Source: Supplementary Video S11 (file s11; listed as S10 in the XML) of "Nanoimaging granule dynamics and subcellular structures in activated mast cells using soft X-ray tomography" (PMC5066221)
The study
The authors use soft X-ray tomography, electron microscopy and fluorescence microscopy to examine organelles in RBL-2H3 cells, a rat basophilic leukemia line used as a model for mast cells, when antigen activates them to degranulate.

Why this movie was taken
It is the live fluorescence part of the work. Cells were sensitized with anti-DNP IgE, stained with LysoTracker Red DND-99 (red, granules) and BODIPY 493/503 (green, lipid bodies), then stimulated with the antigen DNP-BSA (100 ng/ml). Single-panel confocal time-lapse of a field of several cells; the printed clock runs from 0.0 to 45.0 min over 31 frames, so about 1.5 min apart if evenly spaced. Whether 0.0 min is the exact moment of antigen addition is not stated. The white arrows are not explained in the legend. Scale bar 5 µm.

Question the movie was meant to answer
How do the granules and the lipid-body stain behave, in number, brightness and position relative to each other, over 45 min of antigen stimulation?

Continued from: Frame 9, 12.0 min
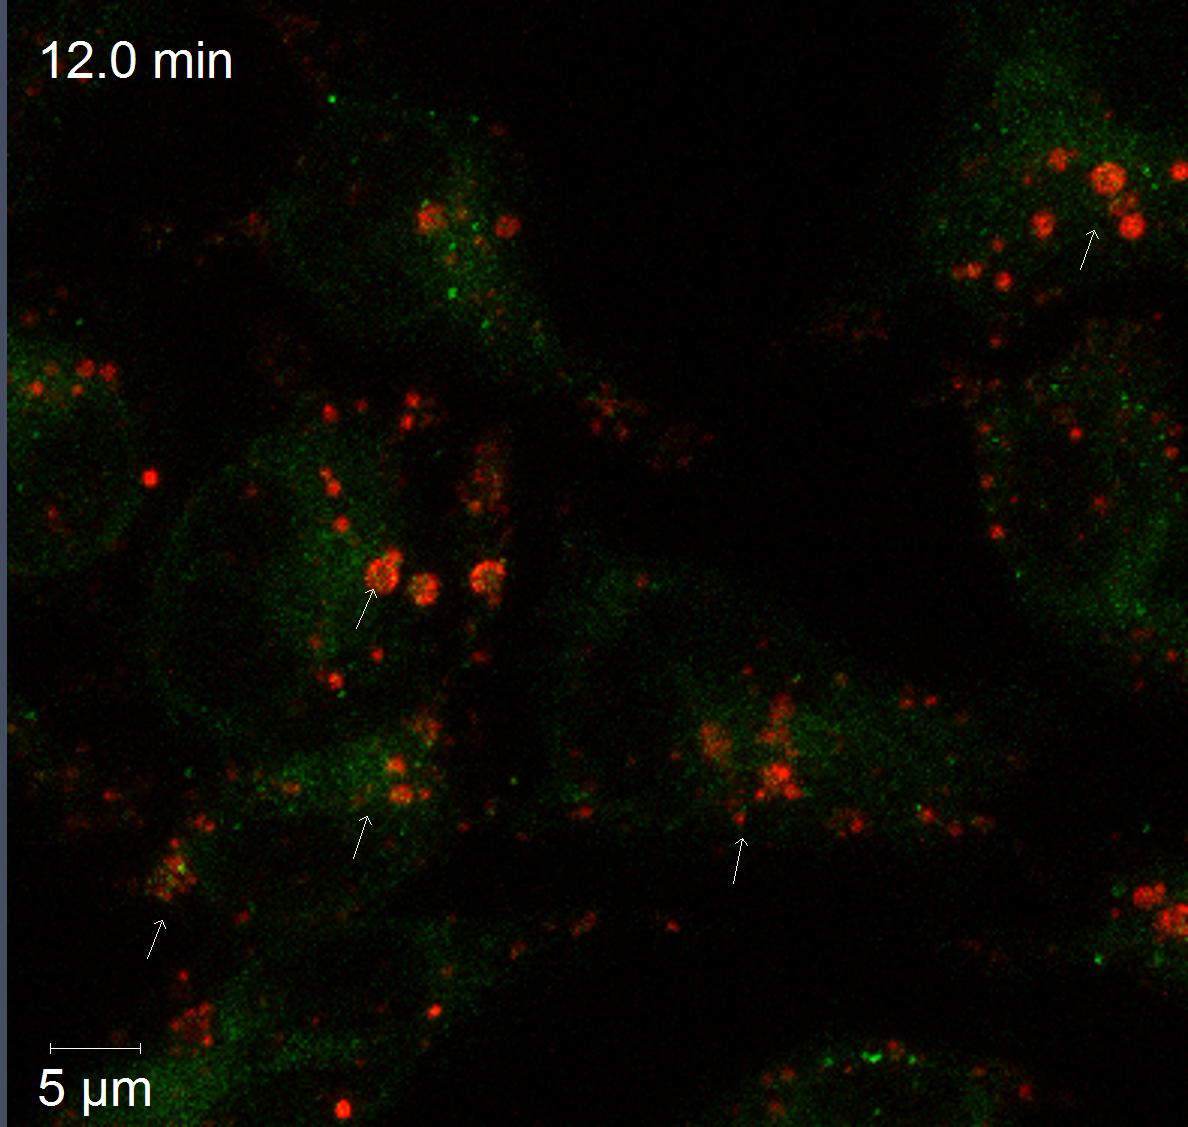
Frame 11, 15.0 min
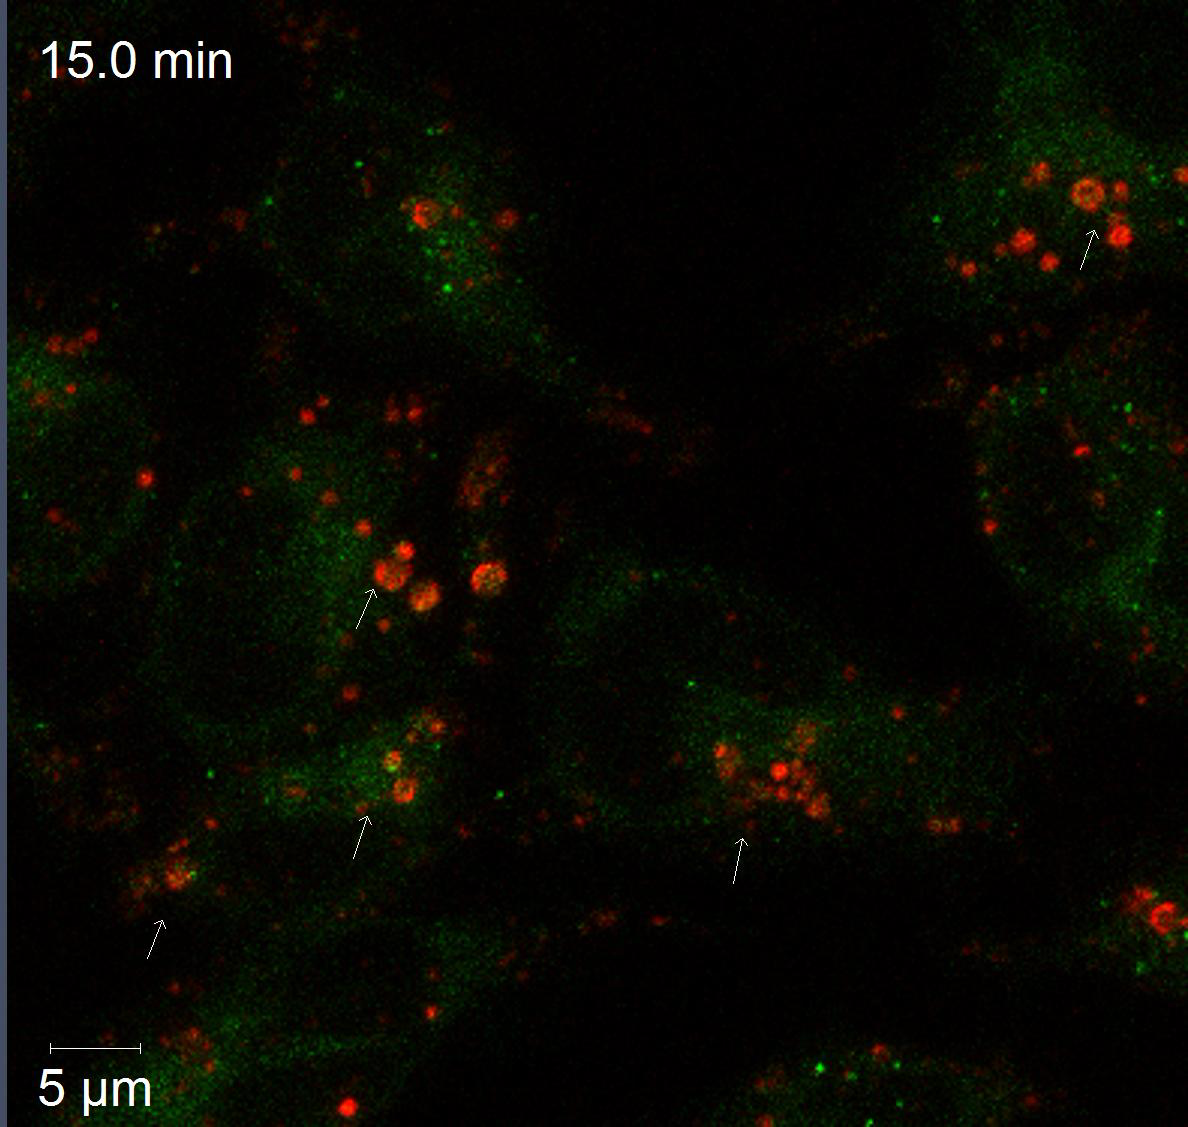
The cells keep their large granules as separate acidic compartments that repeatedly meet and part. In the central-left cell, the small granule blends into the top of the large one at 13.5 min but is a distinct body again at 15.0 min, so that blending was overlap or reversible contact, not full fusion. The large partner moves off and then returns to touch. In the upper-right cell, a crowded group likewise resolves into separate granules.

Several granules, in the upper-left, upper-right and right-edge cells, now show bright rims around dim cores. LysoTracker may be sparse in their lumens, but a shared focus shift could also expose the rings.

In the lower-left cell, BODIPY appears beside the upper granule, then overlaps its ring. This fits lipid-body contact or lipid within the granule, though stacking in depth remains possible. The left-edge cell's marginal granule dims slightly but stays in place, and the middle cell shows fewer peripheral puncta; neither establishes secretion.

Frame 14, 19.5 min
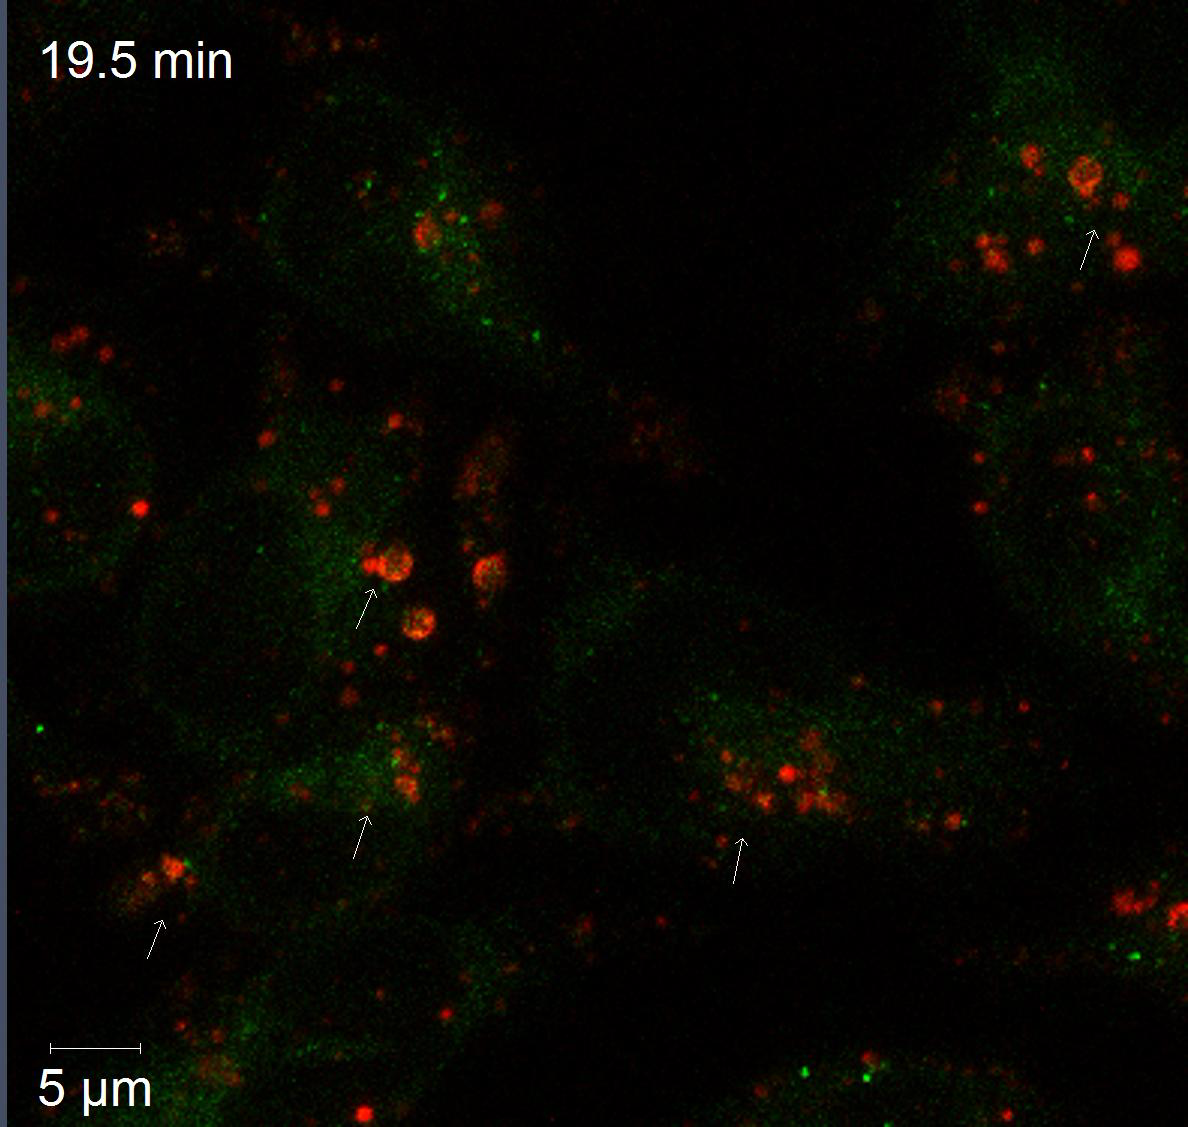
The cells keep their secretory granules acidic and mobile, still without clear mass release. The left-edge cell's marginal granule brightens again by 16.5 min and drifts nearly 2 µm along the margin, so its earlier dimming was probably focus rather than neutralization. The middle cell likewise shows several peripheral puncta at 19.5 min, weakening loss by secretion as the reason they had thinned.

The central-left large granules stay in contact through 18.0 min, then part to about 3.5 µm between centres, again as separate compartments. By 18.0 min a small granule lies on the upper one's other side, where two lobes adjoin it at 19.5 min; crowding prevents matching these to its earlier neighbour. The upper-right cell's ring-like granule gains a small protrusion, which could be docking, early fusion or overlap.

In the lower-left cell, BODIPY no longer clearly outlines the upper granule, favouring passing contact or stacking over stable lipid content. Lipid bodies regroup around the upper-left granules, but across the field BODIPY, which had risen until about 15 min, now falls: the haze by about a sixth and countable puncta by about a third. Because cells dim together, changed dye supply or detection is likelier than lipid-body consumption.

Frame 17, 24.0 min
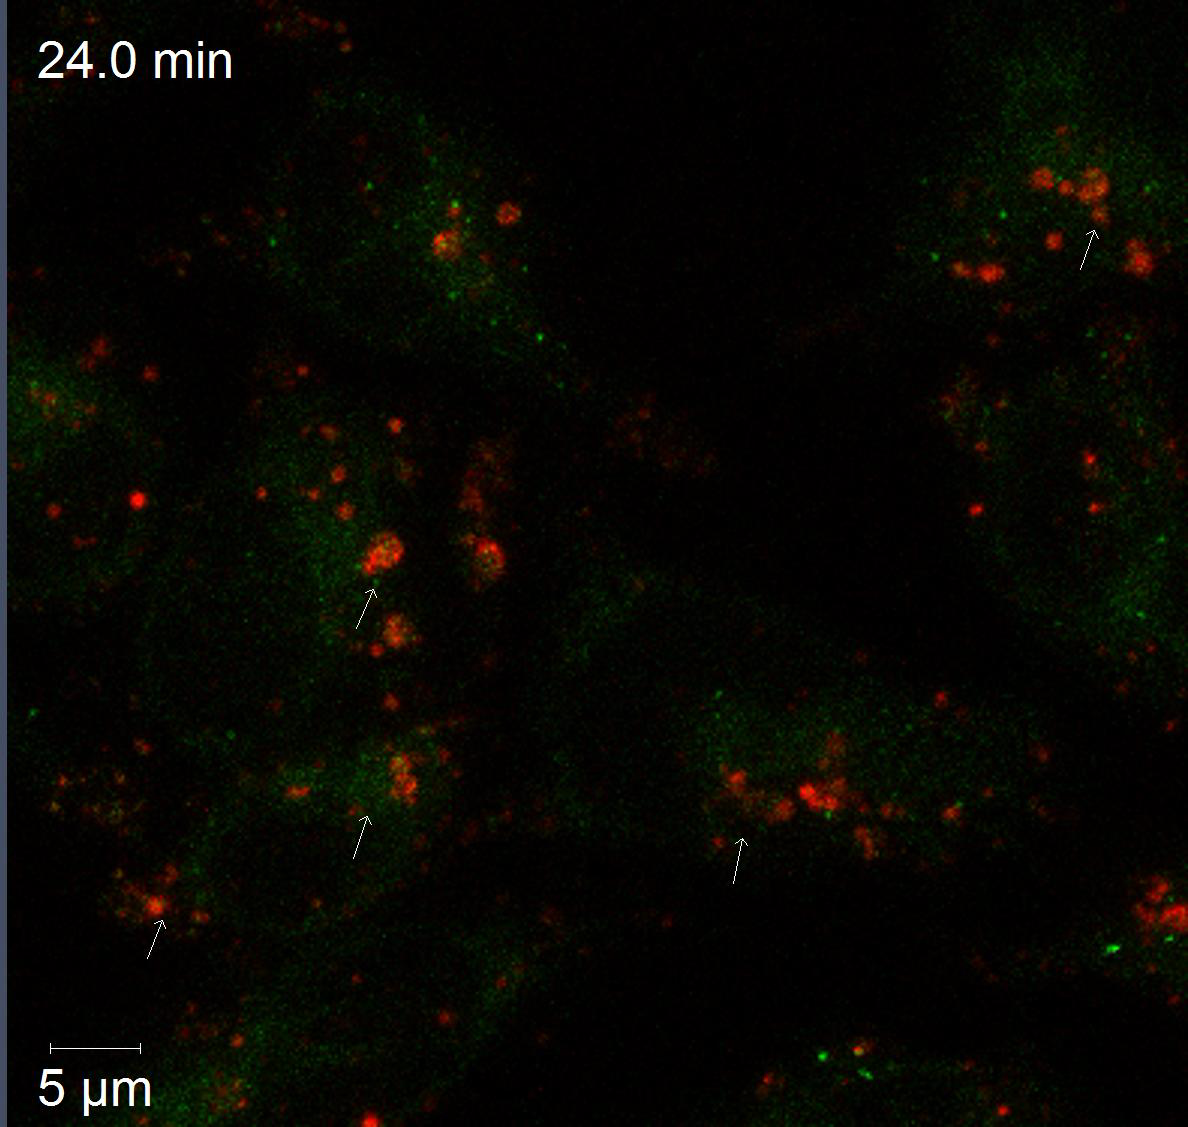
The cells continue to bring acidic granules together, but no complete merger or mass release is clear. In the central-left cell, the two small lobes beside the upper large granule draw in by 22.5 min, and by 24.0 min they form one elongated body with it. This is a better fusion candidate than the earlier passing contacts, although blending here has reversed before and overlap in depth remains possible. The lower large granule stays round until 22.5 min, then looks smaller and ragged; tilt or defocus explains this as well as partial emptying.

The upper-right granule's protrusion now looks like a small neighbour beneath it, favouring contact over fusion. The left-edge cell's marginal granule remains bright and nearly still, so it shows no sign of neutralization.

In the far lower-left cluster, a lipid body shifts around a large granule at 21.0 min, then separates at 22.5 min, supporting transient contact. The granule probably moves about 2 µm deeper into its cluster. BODIPY reaches a low at 22.5 min, with haze about a quarter below its level at 15.0 min and countable puncta halved, then begins to recover. LysoTracker shows no matching dip, so a simple focus shift is not a full explanation.

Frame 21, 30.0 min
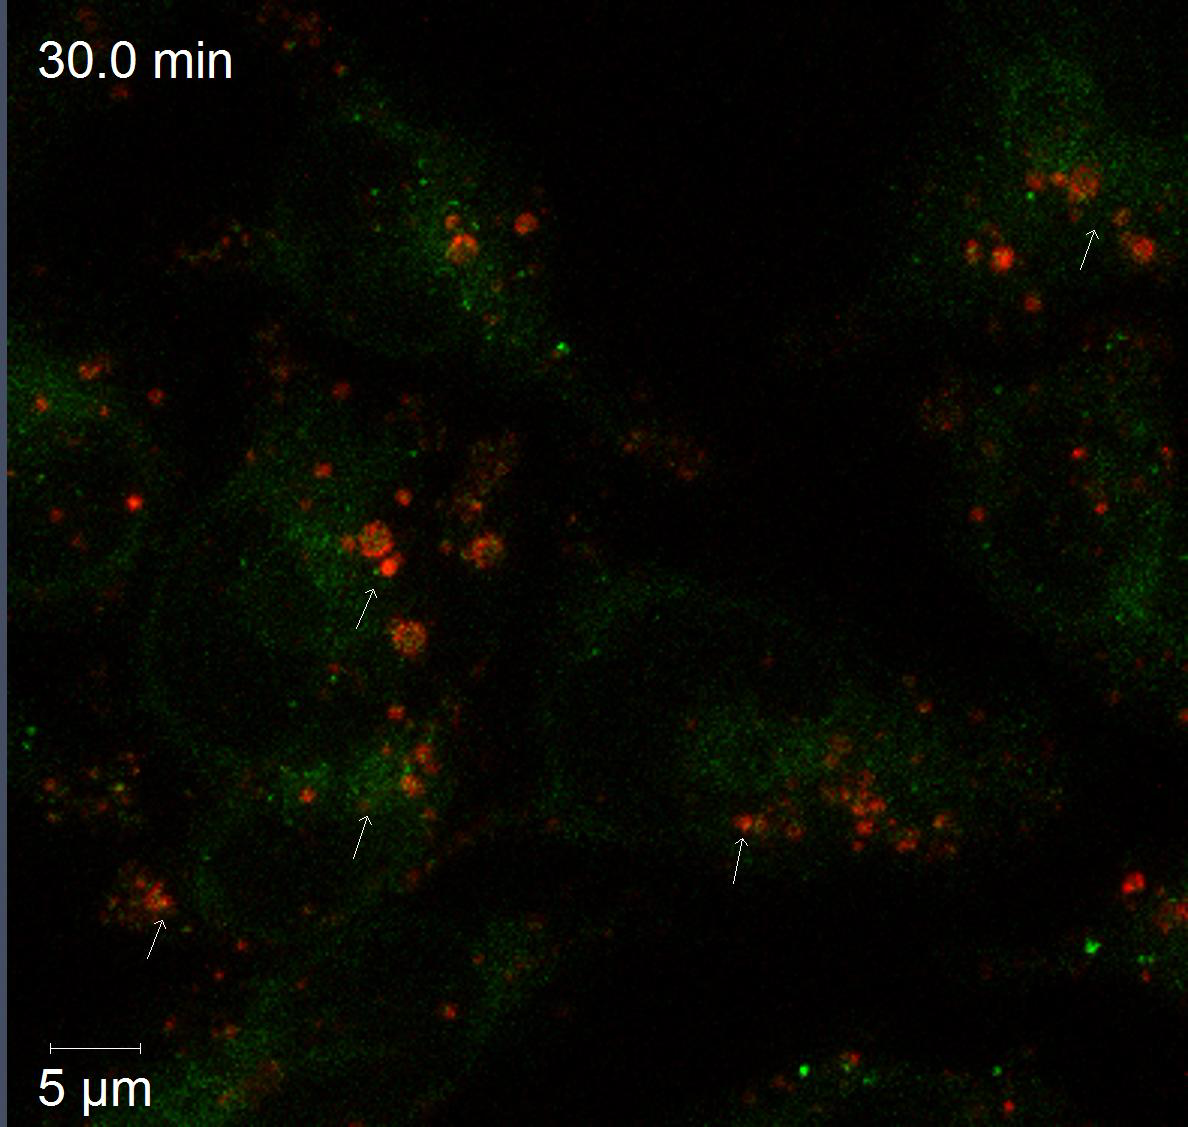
The central-left cell again parts granules that had seemed to be merging, which overturns my fusion candidate at 24.0 min. The joined body stays compact through 28.5 min, but at 30.0 min a round, rimmed granule has a bright small granule just beneath it and a dimmer one alongside. Docking or stacking in depth explains this better than full fusion. The lower large granule, ragged earlier, is round and nearly 2 µm wide again from 25.5 min on, so it was probably tilted or out of focus, not partly emptied.

The middle cell's dense cluster loosens into separate small puncta, while a granule at its near end probably creeps about 2.5 µm over 6 min. Acidic puncta remain, so this looks like redistribution. The left-edge cell's marginal granule also stays acidic and in place.

BODIPY climbs back across the field, with haze up by about a quarter since 24.0 min and countable puncta by about half. It speckles several large granules, perhaps reporting internal membranes or lipid, though channel bleed-through is possible. In the upper-left cell's tapered end, a lipid body probably persists and drifts about 1 µm outward.

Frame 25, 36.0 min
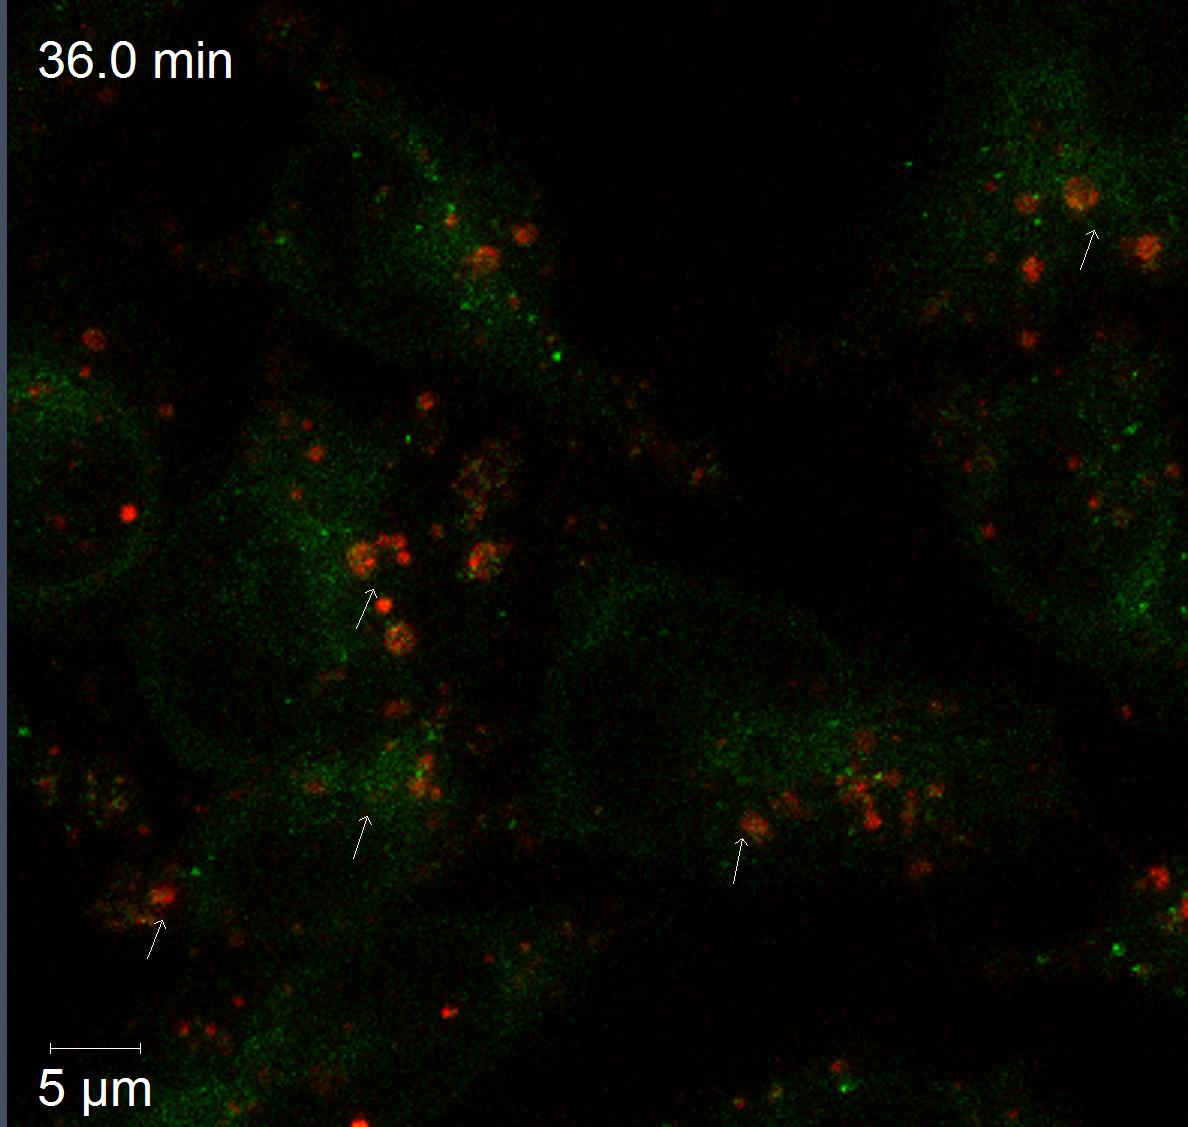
The cells keep small acidic granules in brief contact with large ones, without lasting merger. In the central-left cell, the upper large granule gains lobes at 31.5 min and a bright small granule sits against its side at 33.0 min. By 36.0 min it is round again, with several small granules alongside. A bright small granule, probably the same one, now lies near the lower large granule, so it may be passing between the two. Brief kiss-and-run fusion could be missed at this sampling.

In the upper-right cell, one granule drifts about 2 µm toward the lower margin and stays acidic. The middle cell's cluster dims at 33.0 min and recovers by 36.0, which favours focus over neutralization.

BODIPY still speckles the large granules but not the brightest small ones, making LysoTracker bleed-through less likely and internal lipid or membrane more plausible. The lipid body in the upper-left cell's tapered end persists almost in place, and there is no clear field-wide lipid rise.

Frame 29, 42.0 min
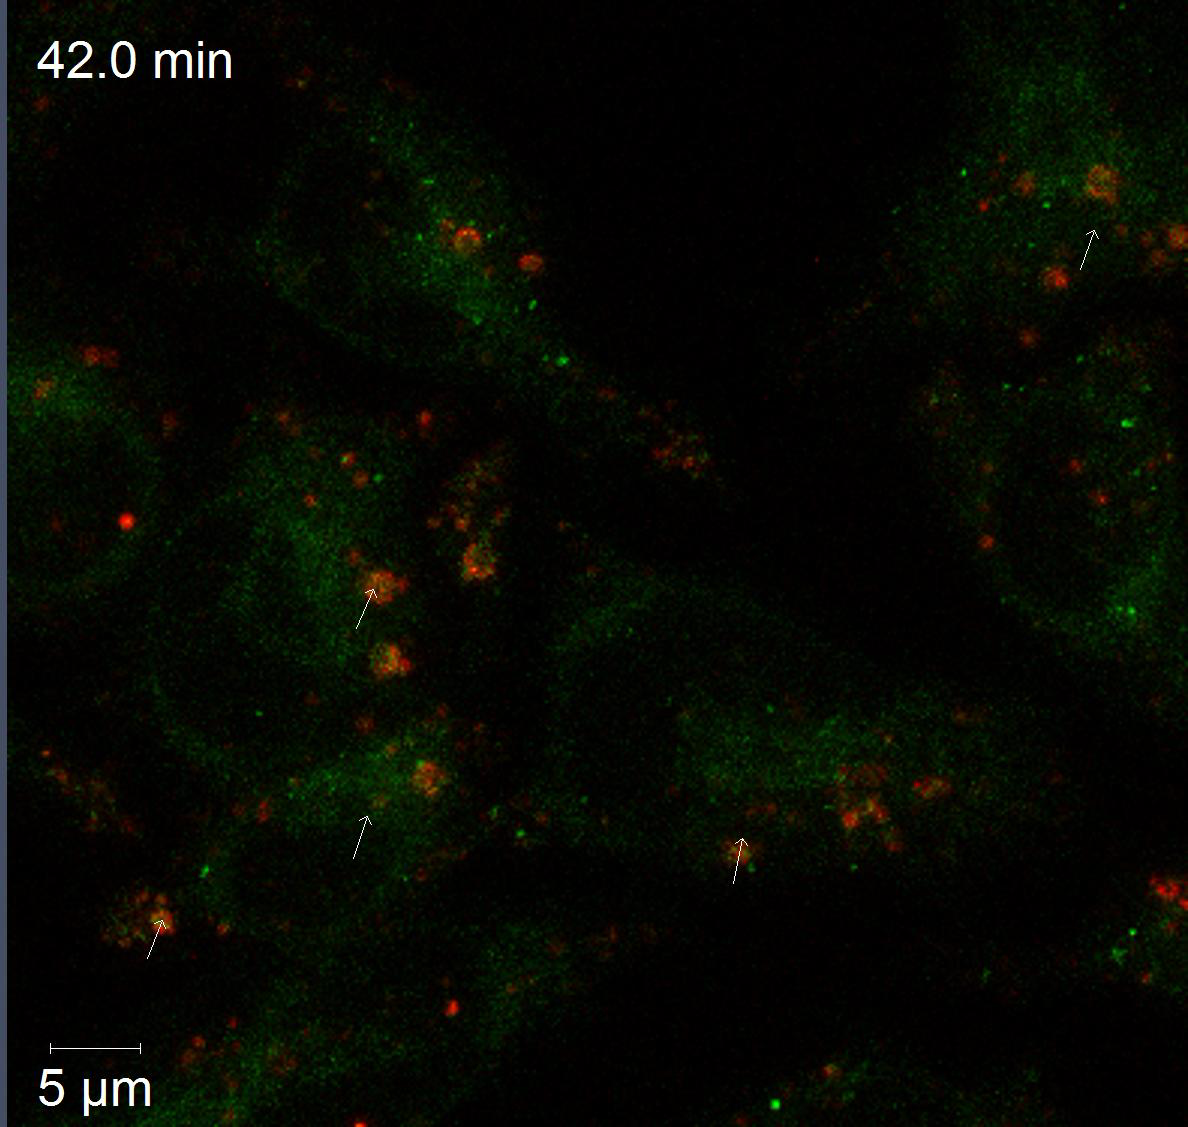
The central-left cell holds a small acidic granule against its lower large granule, without merging the two. The bright small granule that seemed to be passing between the large ones touches the lower one's top at 37.5 min. At 39.0 min a small granule, probably the same one, stands just off the upper right; it abuts there as a bright bead at 40.5 min and lies at the lower right by 42.0. It stays distinguishable throughout, so docking and sliding around, as neighbours did before, fits better than fusion, although a brief pore could be missed. The upper granule gains a cap at 39.0–40.5 min, then shifts nearly 2 µm.

In the lower-left cell, a group of small granules gives way to one mottled body about 2 µm wide, through clustering, focus or fusion. The middle cell's large granule drifts about 1.5 µm toward the margin.

The left-edge cell's marginal granule stays acidic, so release remains unseen. BODIPY still speckles large granules, and the lipid body in the upper-left cell's tapered end persists, without clear growth in lipid-body number over these minutes.

